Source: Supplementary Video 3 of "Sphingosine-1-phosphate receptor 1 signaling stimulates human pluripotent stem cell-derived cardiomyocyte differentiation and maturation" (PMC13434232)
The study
The authors differentiate human pluripotent stem cells into cardiomyocytes in flat (2D) culture by switching WNT signalling on and then off, and test what the lipid sphingosine-1-phosphate (S1P), its receptor S1PR1 and p38-MAPK signalling do in this process.

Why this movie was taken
It compares cultures differentiated from human induced pluripotent stem cells in which S1PR1 was deleted with CRISPR-Cas9 (KO), with or without S1P and with or without anisomycin (ANI), used as a p38 activator. It is bright-field, with no fluorescent marker. Conditions are named by a label at top left: the first frame reads "KO NT" (probably no treatment) and the last "KO S1P ANI"; the clips appear to be shown one after another, and the conditions in between should be read from the labels. Day of filming, frame interval and playback speed are not stated. The supplement gives a 200 µm scale bar, but none is visible in the first and last frames.

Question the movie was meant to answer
Do the appearance of the cultures and any spontaneous contraction differ between the labelled treatments, and if so, how and where in the field?

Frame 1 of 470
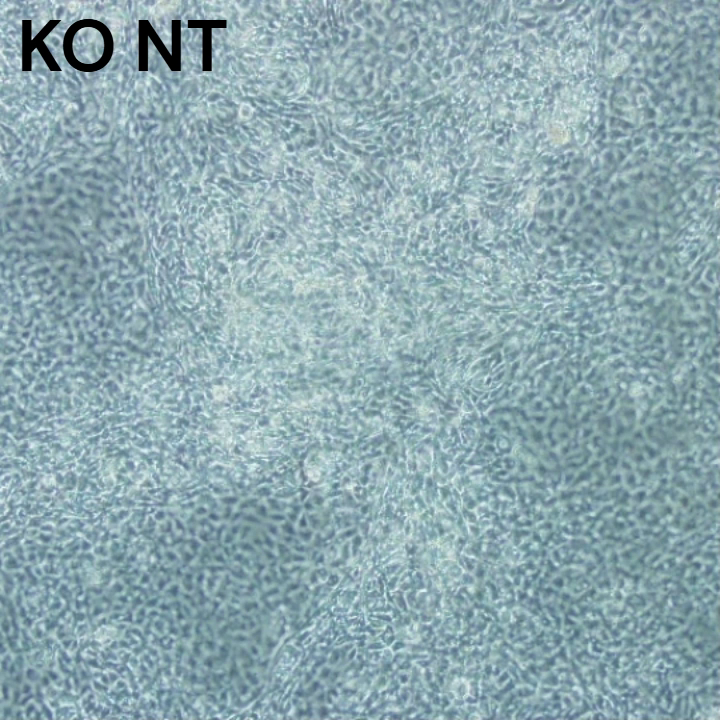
These S1PR1-knockout human iPSCs have been pushed toward a cardiac fate by switching WNT on, which in such protocols drives mesoderm formation, and then off, which favours cardiac progenitors. Cells that complete this path assemble sarcomeres, cycle calcium and couple through gap junctions, so a patch of them contracts rhythmically and tugs on its neighbours. Contraction is therefore a functional readout of differentiation in this unlabelled film. S1PR1 is a G-protein-coupled receptor for S1P. Without it, added S1P can act only through other S1P receptors or routes, whereas anisomycin can activate p38 downstream of the missing receptor. It also activates JNK and inhibits protein synthesis, so it is not a clean p38 switch.

In the untreated knockout, the cells have survived to form a continuous, crowded layer with no obvious gaps and few rounded cells. Compact, polygonal cells form cobblestone territories, separated by paler, probably thicker or multilayered tracts where elongated cells align and swirl. The culture is thus heterogeneous, but shape alone cannot say which cells are cardiomyocytes, progenitors or non-cardiac cells. One still frame cannot show beating; local, repeated, reversible displacement in the next frames would, and the thicker tracts are one place to look.

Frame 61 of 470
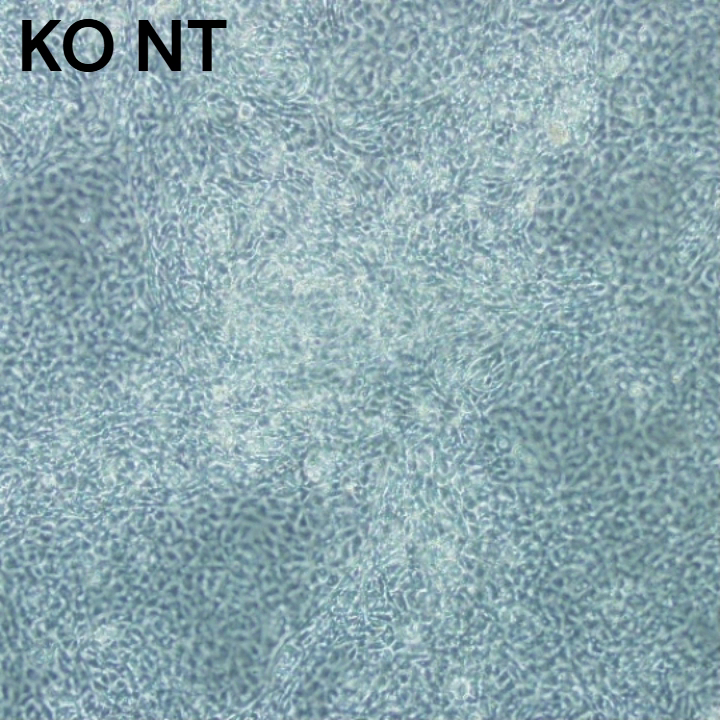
The untreated knockout layer stays mechanically quiet over this interval. Cells in both the cobblestone territories and the paler, swirling tracts keep their outlines and neighbours, and I see no patch that shortens, pulls on its surroundings and relaxes. The slight softening and sharpening of cell borders is no larger than the frame-to-frame flicker, so it is not evidence of contraction. The thicker tracts, which I had flagged as a place to look, show no beating so far.

A still layer could mean that few cells have built working sarcomeres, which would fit poor cardiac differentiation without S1PR1. It could equally mean that cardiomyocytes are present but immature, electrically quiet or too few to move a crowded sheet. Brief twitches between the sampled moments, or slow beats with long pauses, could also be missed. The lack of cell rearrangement probably reflects a short recording of a confluent sheet. This clip gives the no-treatment baseline for the treated knockouts.

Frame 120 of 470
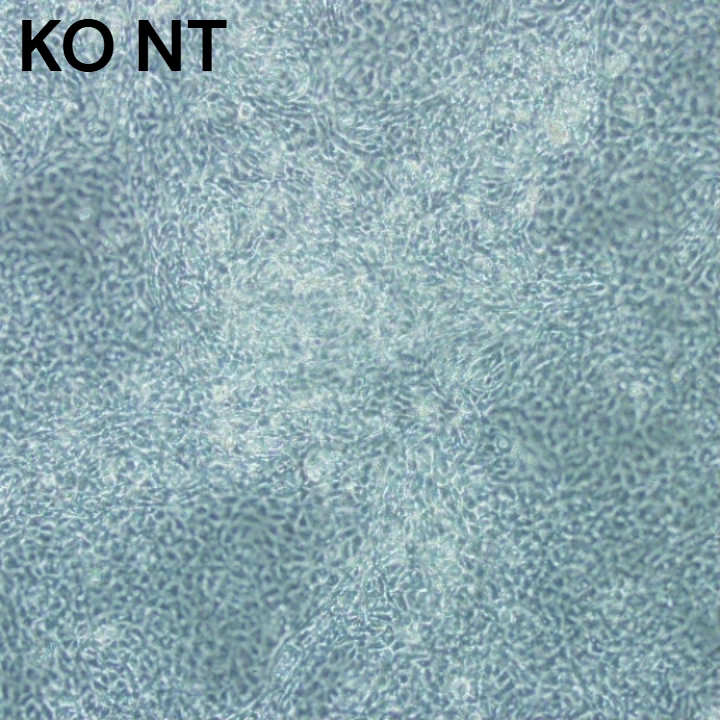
The untreated knockout layer remains mechanically quiet: cells in the cobblestone territories, in the paler tracts and along the borders between them keep their positions and neighbours, and no patch shortens and recovers. Faint changes in border sharpness come and go without displacing cells, so they do not indicate contraction.

This second still interval makes frequent, field-wide beating unlikely. A coupled cardiomyocyte sheet would be expected to drag even non-contractile neighbours with each beat, and nothing here is being pulled. It weakens, but does not exclude, the idea that slow or very brief beats were missed, and small twitches below the resolution remain possible. The quiet still cannot separate a failure to form cardiomyocytes from cardiomyocytes that are present but immature or not firing; a sarcomere stain such as cardiac troponin T, or calcium imaging, would help distinguish these.

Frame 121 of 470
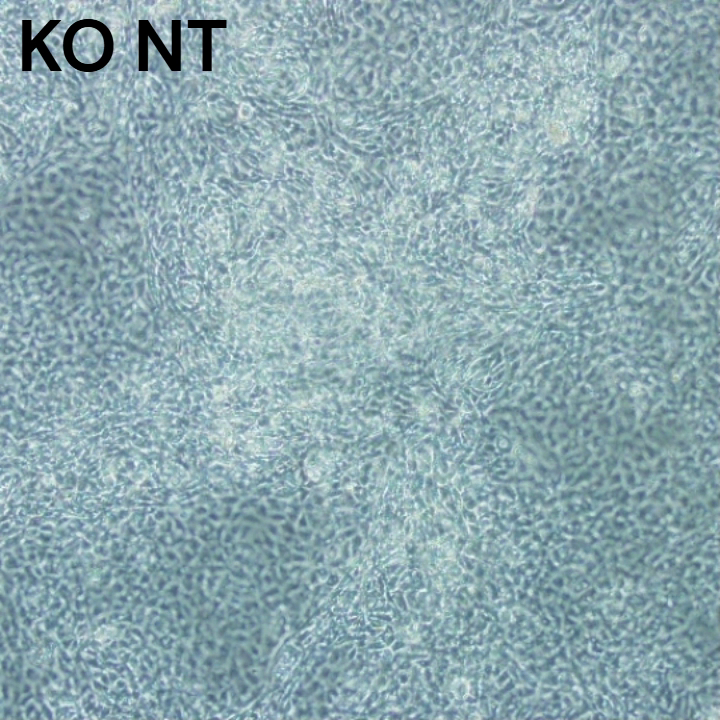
The untreated knockout layer does not visibly move across this single-frame step. Where a swirl of elongated cells meets the cobblestone territory, the most changeable part of the field, the same cells keep their shapes, spacing and neighbours, and the few rounded cells on the layer stay put. The slight differences in border sharpness shift no cell, so nothing here indicates a contraction.

One step adds little to the earlier evidence. If filming was near video rate, which is not stated, it would span only a small part of a cardiomyocyte's contraction and relaxation, and a pause between beats would look the same. It does show that no fast twitch was under way at this moment, and it gives a measure of background flicker that any real beat in the treated knockouts would have to exceed.

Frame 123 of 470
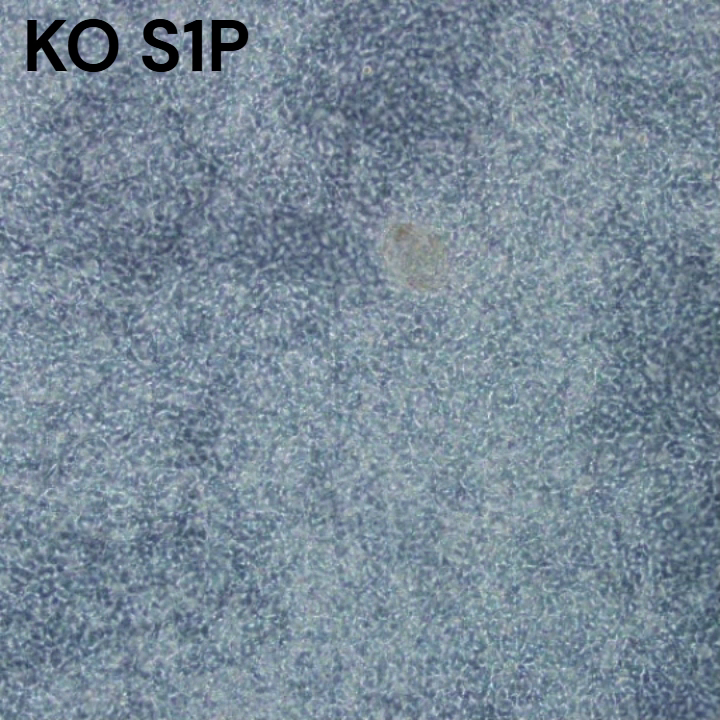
The film now moves to a separate dish, S1PR1-knockout cells given S1P, so the abrupt change in appearance is a difference between cultures and not a response we watched develop. The untreated knockout ended its clip without a visible beat.

With S1P, the knockout cells also form a continuous, crowded sheet without obvious gaps, so they have survived the protocol. Their texture is finer and more even, and the long swirling tracts of aligned cells seen in the untreated dish are not apparent. The cells may be packed more densely or layered differently, but a change in focus, magnification or choice of field could look similar. One rounded, brownish patch is probably a cell clump or debris on the sheet; its identity is uncertain.

Any real S1P effect here would have to run through something other than S1PR1, perhaps S1PR2 or S1PR3. This first frame cannot show whether these cells contract.

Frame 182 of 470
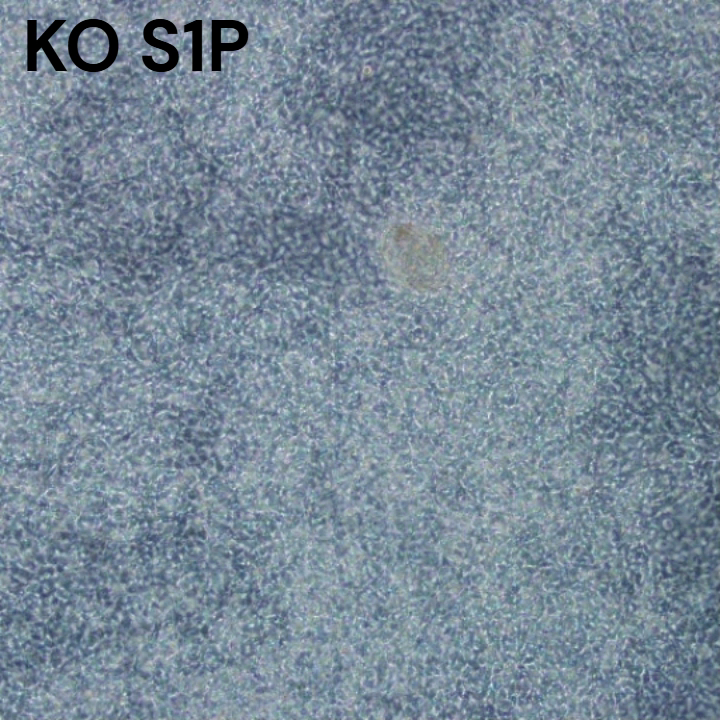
The S1P-treated knockout layer also stays mechanically quiet: across the fine-textured sheet, cells keep their positions and neighbours, and no patch shortens, pulls on its surroundings and recovers. Slight changes in the sharpness of cell borders come and go without carrying cells with them, and the brownish patch holds its place and outline, so it gives no sign of being a beating clump.

Over this interval, then, added S1P has not produced visible contraction in cells that lack S1PR1. That is what one would expect if S1P's pro-cardiac action depends mainly on this receptor, with other S1P receptors unable to substitute. The stillness does not prove it, however: the untreated knockout was equally quiet, and cardiomyocytes here could be present but immature, not firing, or beating between the sampled moments. A receptor-intact culture given S1P would be the needed comparison. The finer texture remains a difference between dishes, with no demonstrated link to cardiac fate.

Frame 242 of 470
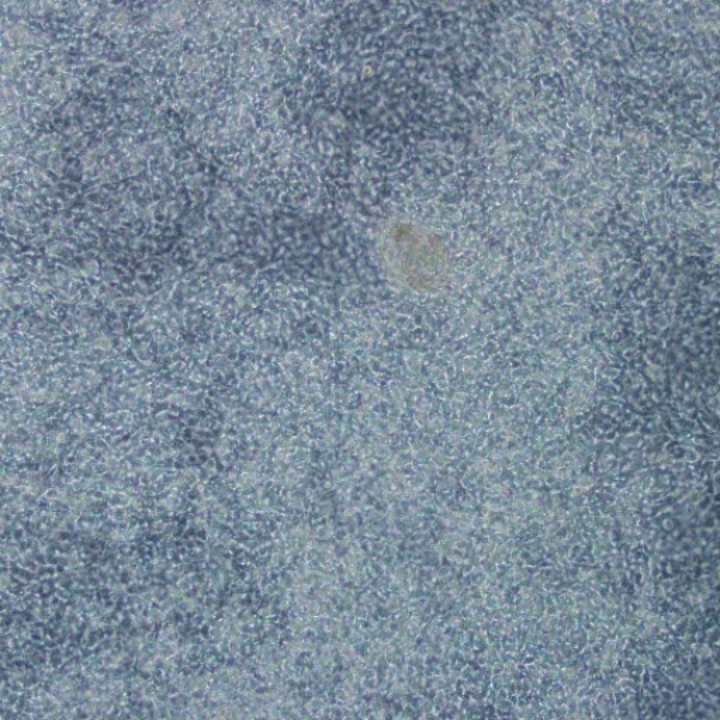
The S1P-treated knockout sheet stays mechanically quiet to the end of this interval. Cells keep their positions and neighbours, including in the darker, densely textured areas, and the brownish patch neither moves nor changes shape. The condition label has gone in the current frame, but the same patch and cell pattern show that this is still the S1P dish.

A second still stretch makes regular, field-wide beating unlikely here, as in the untreated knockout, though rare beats or very small twitches could escape notice. The sheet also does not retract or open gaps. This matters because in other cells S1PR2 and S1PR3 can raise actomyosin tension through Rho; any such signalling here produces no visible shape change during the clip, although steady tension would not show. So S1P has not produced visible beating without S1PR1, and whether p38 activation downstream can do so is a question for the anisomycin-treated cultures.

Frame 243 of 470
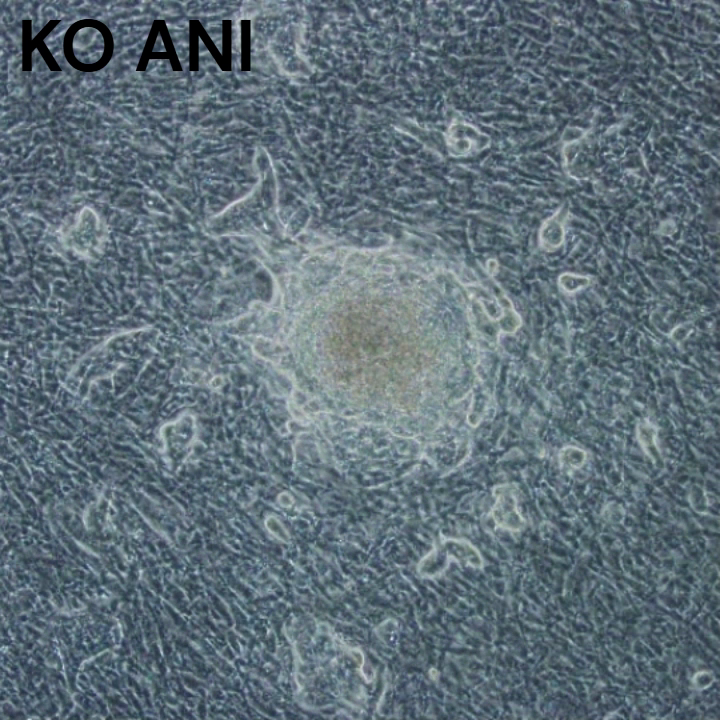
The film switches to another dish, S1PR1-knockout cells given anisomycin without S1P, so the new architecture is a difference between cultures and not a change we watched. Here the cells have built a thick, rounded mound whose centre is dense enough to block light. Its edge is scalloped and drawn into strands anchored in the surrounding layer, which suggests that the cells are, or have been, under tension. Around it, elongated cells lie aligned in a crowded sheet dotted with small bright-edged outlines, which could be small aggregates, raised folds or small gaps.

Mounds like this can form when cells pile up or actomyosin tension gathers a sheet, and in other cardiac cultures such clusters often beat. Shape does not identify cardiomyocytes, though, and p38 activation is only one possible cause: anisomycin's JNK activation or stress, or the choice of field, could also contribute. The mound and its strands are where contraction should show first, but this single frame cannot reveal it.

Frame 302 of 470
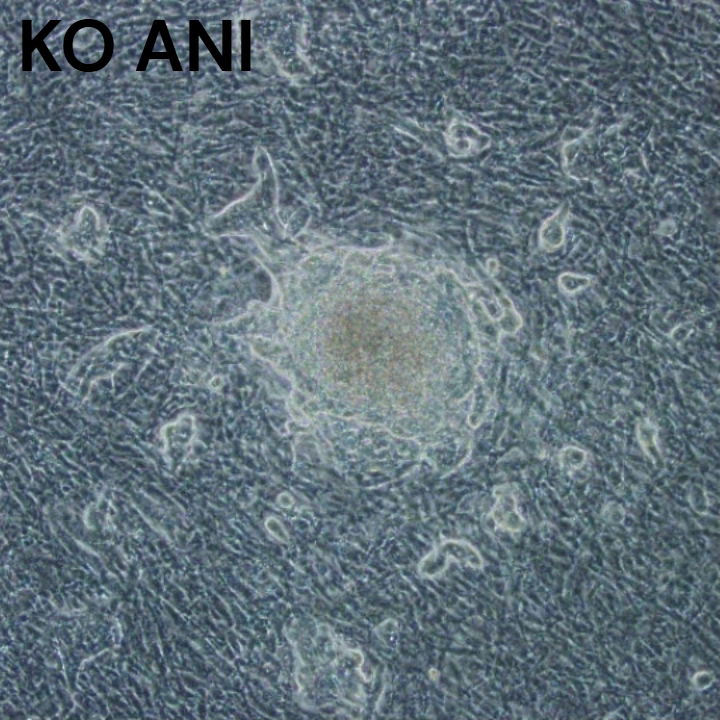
The mound in the anisomycin-treated knockout contracts and relaxes, the first clear beating in this film. It was already shortening as the clip opened, recovered by about frame 258, then sat almost still until about 272, when a second contraction began. In each contraction opposite rims are pulled toward the core and the mound narrows by about 4% within some six frames, holds briefly, recoils over a similar time and settles in a slow tail. Coupled cardiomyocytes firing together, then clearing calcium and letting the stretched tissue spring back, would produce this quick shortening, hold and longer rest, although calcium is not imaged. The current frame lies at the very start of a third pull, so onsets here are about 30 frames apart.

The small outlines nearest the mound are tugged toward it, while those farther out move much less. The motion thus fades into the surrounding sheet, as expected if the beating cells lie in the mound and the sheet is a passive load, and stage drift cannot explain it. The mound does not progressively spread, compact or detach.

Some knockout cells can therefore reach a contractile state without S1PR1 or added S1P. That would fit p38 acting downstream, but anisomycin's other effects could contribute and the film does not measure p38.

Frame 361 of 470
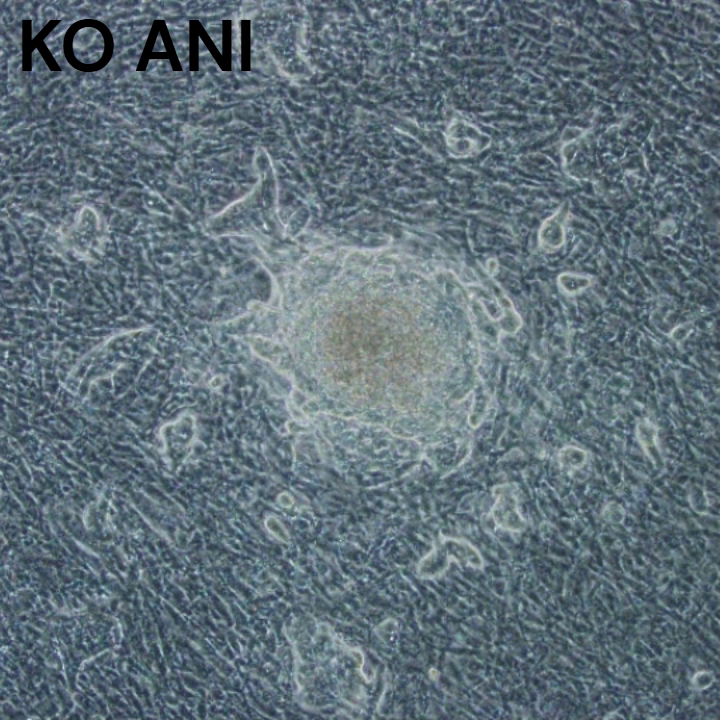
The mound in the anisomycin-treated knockout beats twice more in this interval, most shortened near frames 310 and 348. Each time its dense core darkens and gathers, probably because the thick tissue bunches up and blocks more light, and the rim is drawn inward both on the side of the anchoring strands and on the opposite side, by about as much as in the earlier beats. Each time the mound returns to its starting shape. The nearest sheet and small outlines are tugged along slightly and released, while more distant tissue moves little.

The same shortening of about 4%, with a quick pull, brief hold and recoil, now recurs beat after beat, which fits cells coupled well enough to contract together. The strands and attached layer probably restrain the pull and store the elastic energy that reopens the mound. The pause before the second of these beats was longer: onsets are about 38 frames apart, against about 30 before, so the pacing is somewhat irregular. No frame interval is stated, so this gives no rate in real time.

Unlike the untreated and S1P-only knockouts, this culture therefore contains contractile, probably cardiac, cells without S1PR1. That fits p38 acting downstream of the receptor, although anisomycin's other targets and the choice of field remain alternatives.

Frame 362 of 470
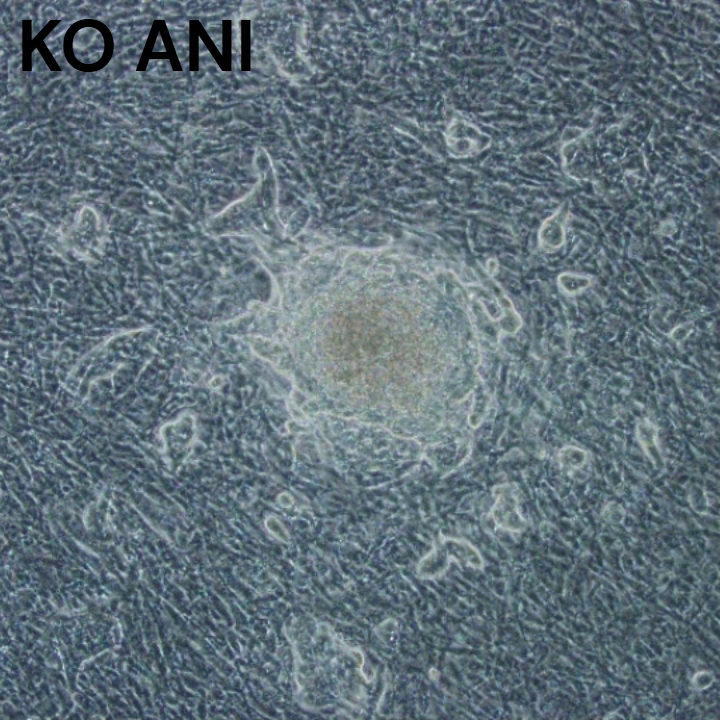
The mound in the anisomycin-treated knockout does not visibly shorten or relax across this single-frame step. Its dense core, the rim away from the anchoring strands and the pockets along that rim keep their shapes, and the aligned cells and small outlines in the surrounding sheet hold their places. Slight differences in fine texture carry no structure with them, so they are only flicker.

The mound is therefore most likely resting between contractions, when cardiomyocytes would have cleared calcium from their cytoplasm and the tissue would have recoiled to its relaxed length. That is an inference, since calcium is not imaged and a single step could also be too short to show a slow movement. The stillness neither adds to nor weakens the earlier case for beating, which rests on the mound's repeated, reversible gathering, and it says nothing about the rate.

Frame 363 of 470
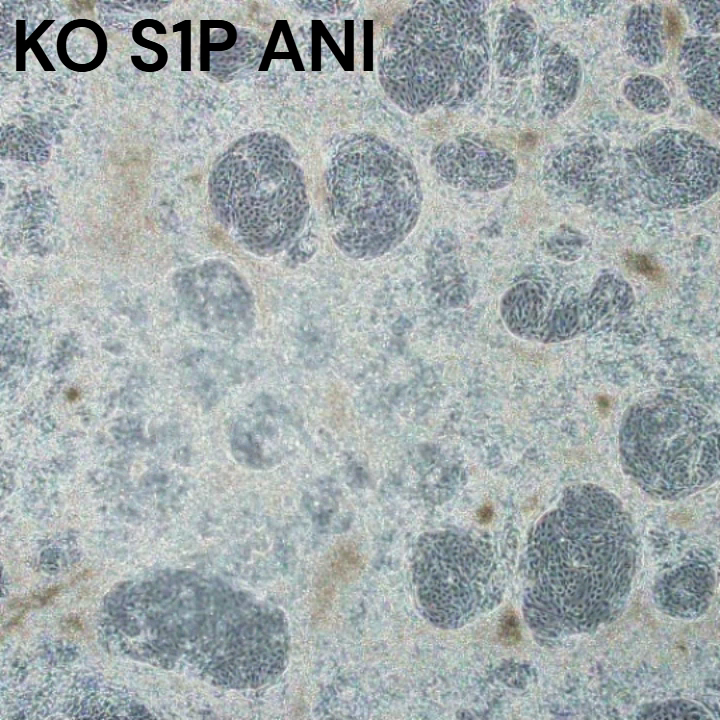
The film switches to the last dish, S1PR1-knockout cells given both S1P and anisomycin, so this is again a different culture and not a change we watched. Here the cells have sorted into two sharply separated arrangements. Rounded islands of small, closely packed polygonal cells, probably thin epithelial-like sheets, sit within a continuous pale network that is probably thick and multilayered, since individual cells cannot be resolved in it and its densest spots block light. The smooth, rounded island borders suggest tension or differential adhesion between two cell populations.

In other 2D cardiac cultures, networks of this kind around flat islands often contain the cardiomyocytes, and they pull the islands as they beat. Unlike the anisomycin-only dish, with its single mound in this field, contraction could therefore be widespread here, with island borders as its most sensitive markers. This single frame cannot show beating, nor separate S1P acting through other receptors from anisomycin's effects or the choice of field.

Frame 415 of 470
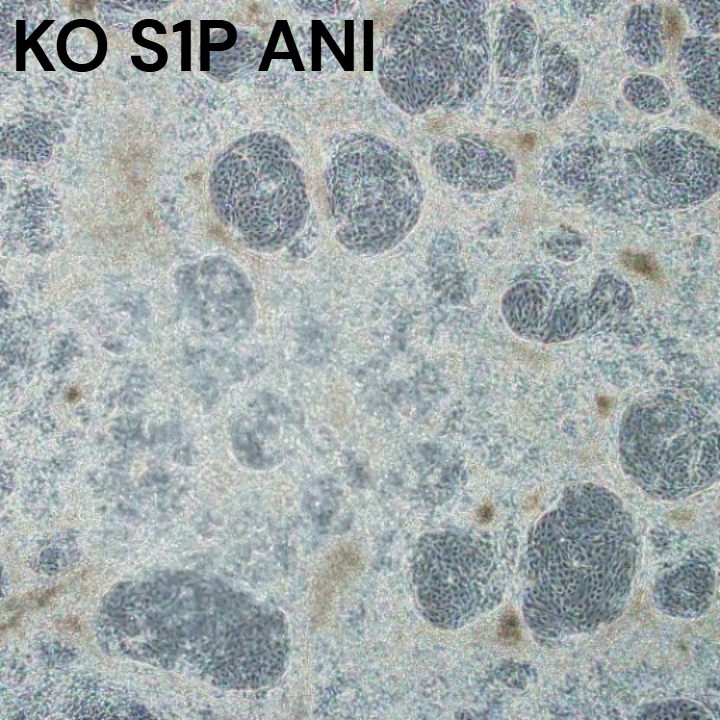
The thick network in the S1P-plus-anisomycin knockout is beating, and its contraction travels as a wave. As the clip opened a wave was finishing around the paired islands. A second began in the network farthest from the pair, beyond the notched island, where shortening peaked near frame 384. It passed the notched island near 396 and the faint island nearest the pair near 402, and reached the network around the pair by about 406. Each place is first stretched and then shortens: the faint islands are carried away from the pair while the far network contracts, then drawn back as the wave passes them. Probably cardiomyocytes excite one another in sequence and stretch neighbours that are not yet active, as models of coupled cardiomyocytes with unequal activation also show (PMC9299844).

The notched island swings by roughly a tenth of its width and returns, so this is a full cycle, larger than any change in the untreated and S1P-only knockouts. Movement covers most of the network, but the large islands on the island-packed side hardly move, so stage drift cannot explain it. By the current frame the tissue near the pair is just past its shortest state. It fits p38 activation supporting contractile cells without S1PR1. The extent is greater than in the anisomycin-only dish, but one field each cannot establish an added effect of S1P.

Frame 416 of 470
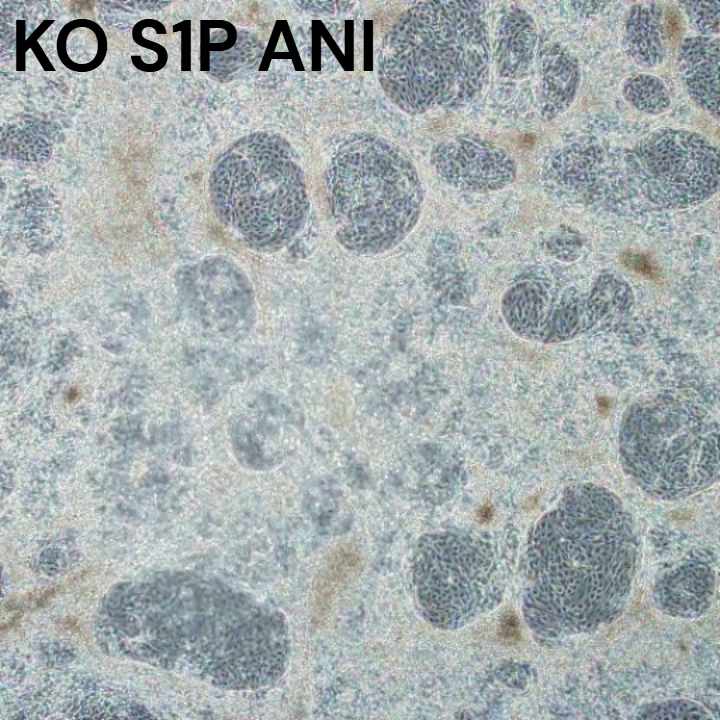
A new contraction is probably starting in the network farthest from the pair, because in this single-frame step the thick tissue and the islands embedded in it begin to slide away from the paired islands. The shift is largest in the far network and smaller at the notched island and the faint island nearest the pair, while the large islands on the island-packed side stay fixed. A graded movement like this is real displacement, far larger than any single step in the untreated or S1P-only dishes.

The tissue near the pair has just passed its shortest state and is lengthening again. Two processes probably combine there: local cardiomyocytes are relaxing, and the far network is taking up tension and pulling on them. One step cannot separate the two, because neither calcium nor force is imaged. If a new wave has begun, the far network should shorten first and the notched island should be carried farther from the pair before it turns back.

